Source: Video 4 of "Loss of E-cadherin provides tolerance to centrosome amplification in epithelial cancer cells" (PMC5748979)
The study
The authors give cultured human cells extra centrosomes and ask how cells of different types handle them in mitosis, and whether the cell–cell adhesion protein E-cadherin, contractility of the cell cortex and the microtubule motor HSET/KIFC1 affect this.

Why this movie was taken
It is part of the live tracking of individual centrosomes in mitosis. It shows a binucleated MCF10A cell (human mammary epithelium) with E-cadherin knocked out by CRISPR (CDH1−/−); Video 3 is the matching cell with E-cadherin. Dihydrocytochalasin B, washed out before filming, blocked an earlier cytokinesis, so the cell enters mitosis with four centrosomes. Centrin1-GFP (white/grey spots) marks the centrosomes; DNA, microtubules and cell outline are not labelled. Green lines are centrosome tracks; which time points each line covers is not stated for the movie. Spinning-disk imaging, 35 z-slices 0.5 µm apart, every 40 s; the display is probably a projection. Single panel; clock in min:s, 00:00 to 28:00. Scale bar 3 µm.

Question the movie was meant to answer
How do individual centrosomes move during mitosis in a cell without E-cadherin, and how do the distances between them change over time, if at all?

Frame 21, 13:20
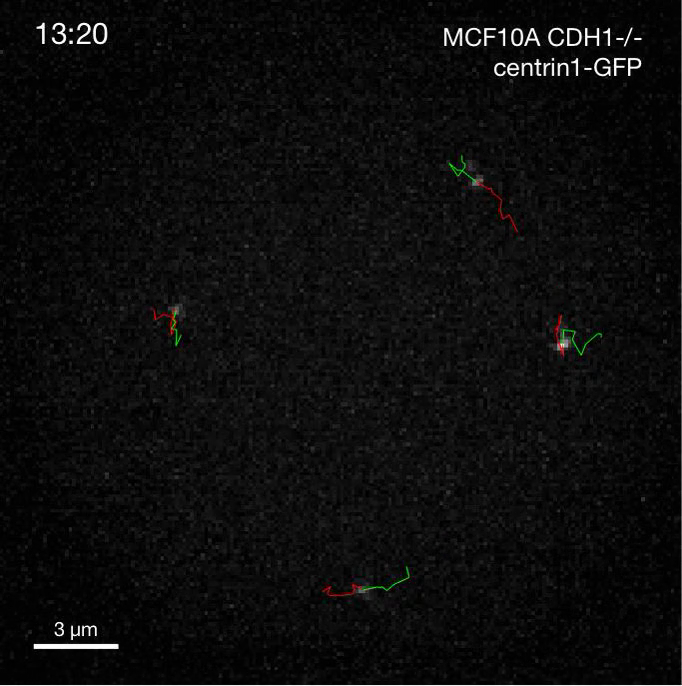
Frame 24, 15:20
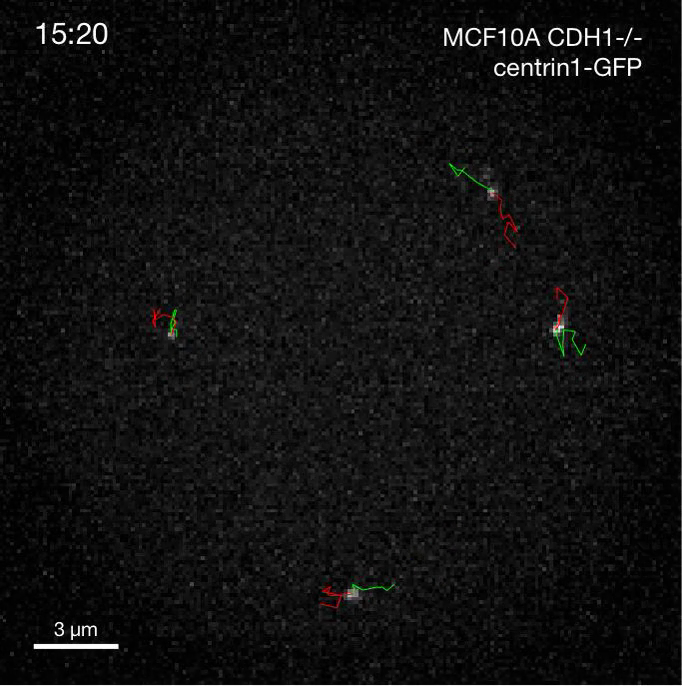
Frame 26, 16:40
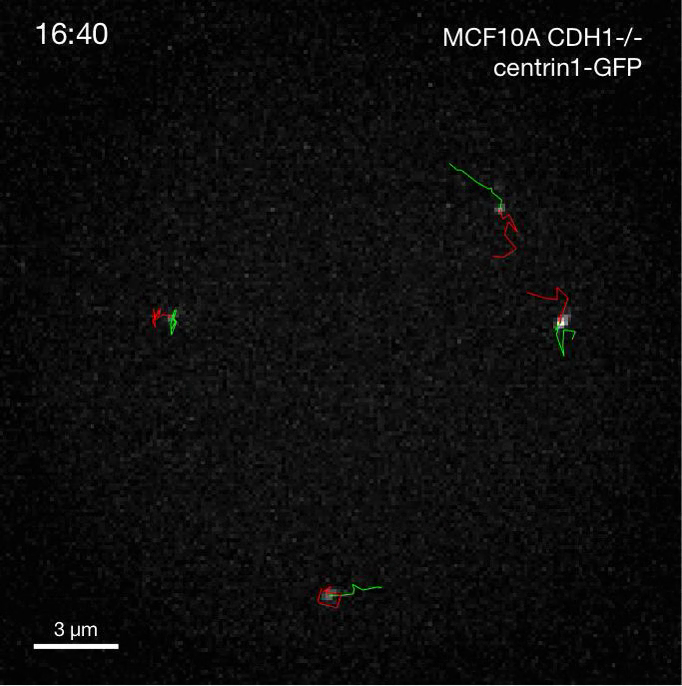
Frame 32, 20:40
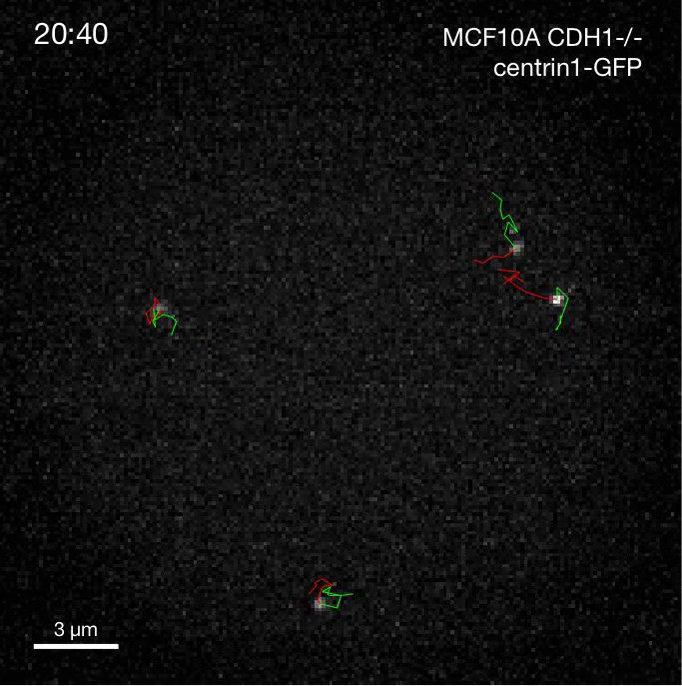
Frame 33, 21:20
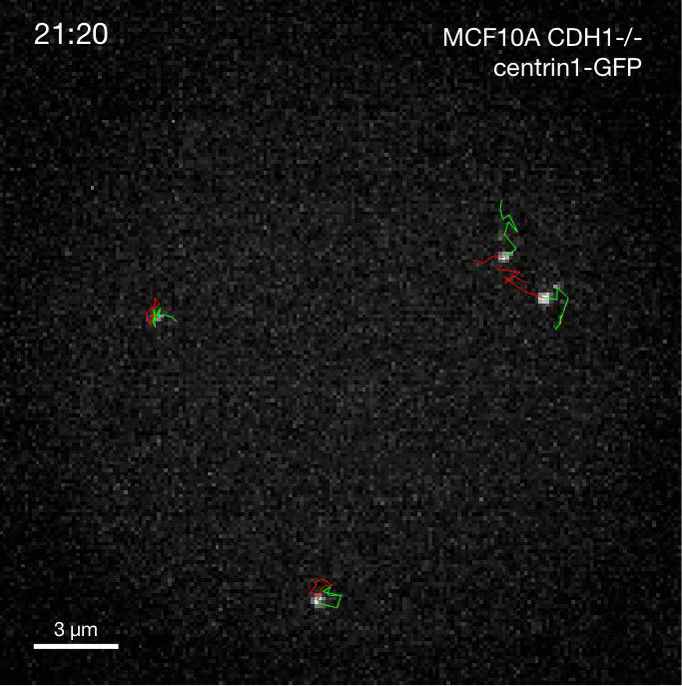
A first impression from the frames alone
The pair closes around a nearly fixed point that is already the third corner of the final triangle. My re-measurement from the contact sheets (about ±0.1–0.2 µm) shows the upper–right gap falling from about 6.6 to 1.1 µm between 13:20 and 28:00. The midpoint of the pair stays within roughly 0.4 µm along the cell's circumference, with in-and-out excursions of about 1 µm. As angles around the four-centrosome centroid, upper moves about +26° and right about −23°, so the approach is close to symmetric. At 13:20 the midpoint, left and lower already form a triangle with sides of about 12–13 µm, as at the end. The notes describe the equilateral shape only at 28:00. Inference: the spindle may already have had three pole sites, one of them split, before the centrosomes met. Balanced forces within the pair would also leave the midpoint still, as mutual microtubule sliding by HSET or dynein should. Independent cortical pulls would keep it still only by coincidence.

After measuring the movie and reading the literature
Midpoint of a closing centrosome pair barely shifts
In one cell, two of four centrosomes closed from 6.6 to 1.1 µm with nearly equal shares from 13:20 on, but counted from their widest gap one did about 70% of the moving, none of three other closing pairs was symmetric, and the "three-cornered" layout was already there when the pair was furthest apart.

Not testable here: 3D paths, spindle shape, or motor dependence in this cell, because the film is a projection showing centrin only. What follows is seen unless marked.

In this E-cadherin-null cell two of four centrosomes come together: 6.57 µm apart at 13:20, 1.18 µm by 23:20. From 13:20 they share the journey nearly equally (2.93 and 2.69 µm) and their midpoint ends almost where it began, after wandering over 1.05-1.18 µm along the pair axis and 1.7-1.8 µm in and out.

Three checks weaken the meaning. First, the start matters. The gap peaks at 9.5 µm near 05:20; from there the right centrosome does 6.0 µm, the upper 2.5 µm, and the midpoint shifts 1.8 µm. Starts at frames 17, 21 and 28 give near-equal shares; 9, 13 and 25 do not. Second, the midpoint is not unusually quiet: spread 0.60 µm, within the other five pairings (0.45-0.73 µm) and pairs in two HSET-depleted cells that never cluster (0.42-0.95 µm). Against my reading, its net displacement is the smallest of the six pairings. Third, the triangle does not show three poles: it was about as regular at 05:20, with four well-separated centrosomes (side CV 0.040), as at 13:20 (0.031) or the end (0.043). In the two HSET-depleted cells, 4 of 8 adjacent pairs give 0.033-0.049 and 4 give 0.087-0.157. A perfect square alone gives about 6%.

Equal shares do not repeat: 0 of 3 other closing pairs. In Video 3 one centrosome does 89-94%; in Video 1 the upper pair splits about 1:3, and the lower pair's midpoint drifts 27 px during 80 px of closure. So equal sharing is seen in 1 of 4 pairs, only from 13:20, and a fixed midpoint is no general sign of mutual sliding in these films. A balanced pull in this one pair is not excluded.

Whether pole territories precede meeting is untested here. Video 1, with DNA, is mixed: the plate is bar-shaped (aspect 2.9) while the upper pair is at 80% of its widest gap, but the lower pair had already closed as the plate formed. That is 1 of 2 pairs in one cell, and cause could run either way.

The paper reports the approach, its 7-8 µm onset and 15-min duration, and plots scalar separation (Fig. 6); Fig. S6 was read by legend only. Midpoints and shares were not found. Pole coalescence was described earlier. Conclusion: ordinary clustering, window-dependent symmetry, non-diagnostic triangle.

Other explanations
These are not mutually exclusive with the best explanation.
(1) Balanced mutual pull within the pair (HSET/dynein sliding) holds the midpoint. For: near-equal shares in frames 17-36 and 21-36; the paper shows HSET is needed for clustering. Against: 30/70 share over the full approach; 0 of 3 other closing pairs symmetric. The step test found co-movement along the pair axis (r +0.75 at lag 1, +0.81 at lag 5) and not opposed steps; this is confounded by shared motion and cannot exclude a slow mutual pull. About 15%.
(2) A split third pole site already exists before the centrosomes meet. Untested here: no DNA or microtubules. For, in kind: in Video 1 the plate is bar-shaped (aspect 2.6-2.9) at frames 31-34 with the upper pair at 126-113 px of its 141 px maximum. Against, in the same cell: the lower pair had already closed to 21 px by frame 31, so it closed during and not after plate shaping; aspect was already 1.9-2.0 by frames 10-19. So 1 of 2 pairs in 1 cell fits. The triangle in Video 4 is non-diagnostic. About 20%.
(3) Tension or spacing from neighbouring poles centres the pair: at frame 21 the three other gaps are 11.6, 11.4, 12.1 µm, near the paper's 11-12 µm for unclustered pairs. Not separable from (2). About 20%.
(4) Drift or tracking artefact: excluded for the closure (net centroid drift about 0.7 µm; overlays correct). Projection hides z, so shares and the 1.1 µm end gap are lower bounds on 3D motion.

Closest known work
PMC5748979 (source, opened): the nearest; same movie and same directed approach, reported as pair separation only. Left as new: share of closure per centrosome and midpoint path in one cell, without a mechanism. PMC2719800 Silkworth 2009 (opened, keyword passages): multipolar prometaphases inferred to become bipolar by pole coalescence; fixed cells and live phase-contrast, no centrosome tracks in the passages read. PMC7250578 Baudoin 2020 (opened, keyword passages): DCB-made tetraploid cells, 2:2 versus 3:1 clustering; "asymmetric" there means number per pole. PMC3208627 and PMC6422193: abstract openings only. Eight searches, titles and abstracts only, gave no paper measuring midpoint or relative contribution.

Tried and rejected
First tracker dropped the dim upper spot because of a text mask; redone. Four-centroid frame rejected as circular. Step-correlation test confounded by shared motion. Video 3 right-hand spot lost after about frame 33, reseeded from frame 50. Shares for the Video 1 upper pair in the frame of its lower pair were discarded because that reference pair is itself closing; plate coordinates used. Video 1 is in pixels; its scale was not established. Not run: 3D midpoint, as no z data are in the files.

